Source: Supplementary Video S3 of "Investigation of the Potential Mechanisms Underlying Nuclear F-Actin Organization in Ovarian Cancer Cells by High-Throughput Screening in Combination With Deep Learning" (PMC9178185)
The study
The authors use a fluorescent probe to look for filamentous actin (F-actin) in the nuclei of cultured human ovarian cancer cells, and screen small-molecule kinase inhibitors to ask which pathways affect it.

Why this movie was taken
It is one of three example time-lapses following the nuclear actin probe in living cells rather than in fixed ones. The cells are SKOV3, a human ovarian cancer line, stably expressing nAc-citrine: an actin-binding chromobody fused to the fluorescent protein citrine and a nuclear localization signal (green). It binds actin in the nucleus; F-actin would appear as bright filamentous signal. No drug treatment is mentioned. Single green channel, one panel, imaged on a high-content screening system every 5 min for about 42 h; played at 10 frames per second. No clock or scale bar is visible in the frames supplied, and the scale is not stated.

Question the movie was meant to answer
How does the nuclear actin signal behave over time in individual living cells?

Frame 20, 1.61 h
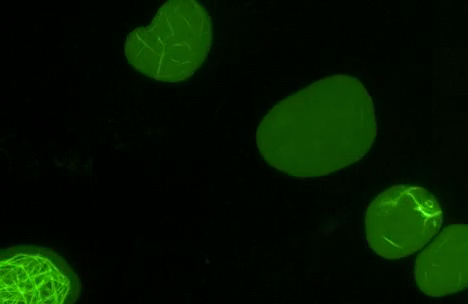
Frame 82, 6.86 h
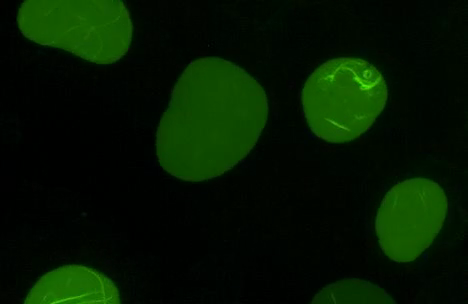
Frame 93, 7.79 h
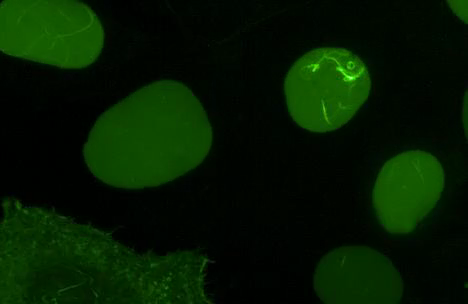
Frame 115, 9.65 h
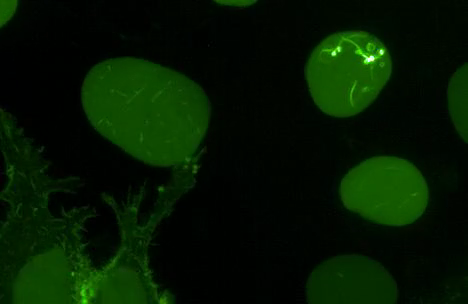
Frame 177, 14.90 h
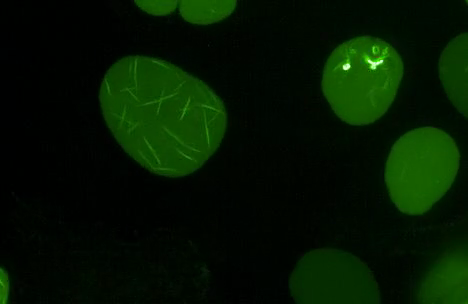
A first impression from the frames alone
Micron-scale-looking actin rings and nodes outlast the long bundles, and a node opens into a ring. Seen: a hollow ring is present by 1.19 h and ring structures remain to about 27.1 h. Arch ends condense into bright nodes by 9.65 h, the long bundles fade around 14 h, and another node opens into a ring by 21.00 h. The same nucleus therefore holds two actin forms with very different lifetimes. Inference: rings could coat a nuclear body, nucleolar remnant or envelope infolding, or could be closed bundles that lack disassembling ends. The absolute size is unknown because no scale is given. Ring-shaped nuclear actin over this duration is not mentioned in the background.

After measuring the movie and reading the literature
Small actin rings persist in one cancer nucleus
In one ovarian cancer cell nucleus a small hollow ring of actin-probe signal stays visible for about a day while the first long fibres fade, and small rings also appear for a shorter time in one nucleus of a second movie; what the rings are made of and how they form was not tested.

What could not be tested comes first. No phalloidin, lamin, nuclear-body or 3D data exist for these rings, and the display saturates at the nodes. Composition and mechanism are therefore inference.

What is seen: one nucleus carries a small hollow ring near its upper edge from frame 15 to about 319-322, roughly 1 to 27 h. It blurs around frames 243-245 and lies in a crowded cluster after about 253. In a set of 23 of 64 fits chosen for open shape, the rim exceeds the centre in 20, and exceeds the 99th percentile of random positions in 19. Its radius is about 3.2-3.5 px in a nucleus about 84 px across.

The nucleus begins with an arch of bundles and a separate lower bundle. From about frame 95 the arch ends condense into bright nodes. The lower bundle fades, from 0.7-1.5 of the nuclear median to 0.35 by frame 171, but faint filaments return at 255-279. The ring outlasts the first bundles in this one nucleus; no general difference in lifetime follows.

The geometry is suggestive. By eye, ring A goes from open to a short line at 234-246 and back, as a flat hoop would. But the line is shorter and dimmer than expected and several fits failed, so a local focus shift is possible. The node said to open at 21 h already looked hollow at 232-233. At frames 250-306 its axis ratio ranges 0.01-0.74 with a steady radius of 4.11+/-0.22 px, and tracks position (rho -0.68) and also time (rho 0.73). At 224-249 there is no relation with position, and its radius was 3.35 px. The two rings do not tilt together. Tilt probably contributes to the opening, but real opening is not excluded.

Rings also occur in one edge-cut nucleus of Video1, for at most about 2.5 h in view, and were not seen in 16 frames of Video2. So the shape is seen in two nuclei and the long life in one. The cell then appears to enter mitosis at 333-334; rings were already unresolved at 331-332.

I favour hoops of bundled actin at about 45%. Probe-driven aggregates are the main rival. The source paper reports long-lived nuclear filaments, but I found no rings in the passages and figures checked. Nearly flat actin rings are known in protein droplets, and bundled nuclear actin is known. What remains new is the ring shape inside two nuclei, within an incomplete open-access search.

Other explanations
1. Probe/actin aggregate or cofilin-type inclusion, favoured by chromobody expression, about 25%. For: very bright nodes, a huge saturated mass in the Video1 ring nucleus. Against: hollow, and continuous with filaments as the nodes form. The paper's phalloidin control (Fig. 1F) shows filaments, and does not test rings.
2. Actin on the surface of a round body (nucleolar remnant, nuclear body, condensate), about 15%. For: near-constant size, clustered at one edge. Against: the line phase of A, though defocus weakens that argument.
3. Nuclear envelope fold or invagination, about 8%. For: peripheral position. Against: far brighter than diffuse signal and attached to bundles. No lamin channel.
4. Focus artefact as the whole explanation, about 3%; as the cause of the line phase only, quite possible. Frame-wide sharpness is steady (16.8-21.6, frames 224-310), but that does not exclude a local focus shift, and this nucleus blurs at 243-244.
5. Remaining about 4%: other.
A separate question: lumen truly opening in a node versus tilt of an existing ring. Undecided.

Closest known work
Nearest opened: PMC9178185 (the source, by passages): same cells and probe, long-lived nuclear F-actin. Left as new: the small ring shape and the condensation of bundles into nodes, seen in 2 nuclei (day-long in 1).
PMC4110419 (opened by keyword): NLS-YFP-actin forms bundled nuclear filaments that recruit cofilin; filament-bearing cells were not seen to pass mitosis. No rings in the passages returned.
PMC13039813 (opened by keyword): actin in VASP droplets forms tight, nearly 2D rings, shells or discs. Same shape, but reconstituted outside nuclei.
PMC5053997 (opened by keyword): stable nuclear filaments, cofilin/actin rods and large puncta; no rings in the passages returned.
PMC5225641, PMC12727941, PMC8067577 (opened; no match for ring words): Dictyostelium nuclear rods, nuclear F-actin in ferroptosis, and a nuclear actin review.
PMC10674001 (opened by keyword; only reference-list text returned). Its abstract in search says probes themselves promote nuclear actin polymerisation, which supports the aggregate rival.
PMC8478941, PMC11009352 (abstracts only): crosslinked actin rings in vesicles and droplets.

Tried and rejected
Automatic ring detector on all three live movies: 30 of 39 frames in the target nucleus, but also 47 of 63 Video1 frames and 14 of 63 Video2 frames, firing on mesh loops and cytoplasm. Too unspecific, so repeats and the absence in Video2 rest on inspection. Common tilt of rings A and B: not supported (rho 0.11, p 0.68, n=17). Ring A fits after 249 and in early frames are mostly contaminated by neighbours; the hollowness set (23 of 64 fits) was selected for open rings. The hypothesis that tilt alone explains B is not upheld: radius grows about 20% and intensity rises. First tracker failed on touching nuclei. No micron sizes, since no scale is stated.

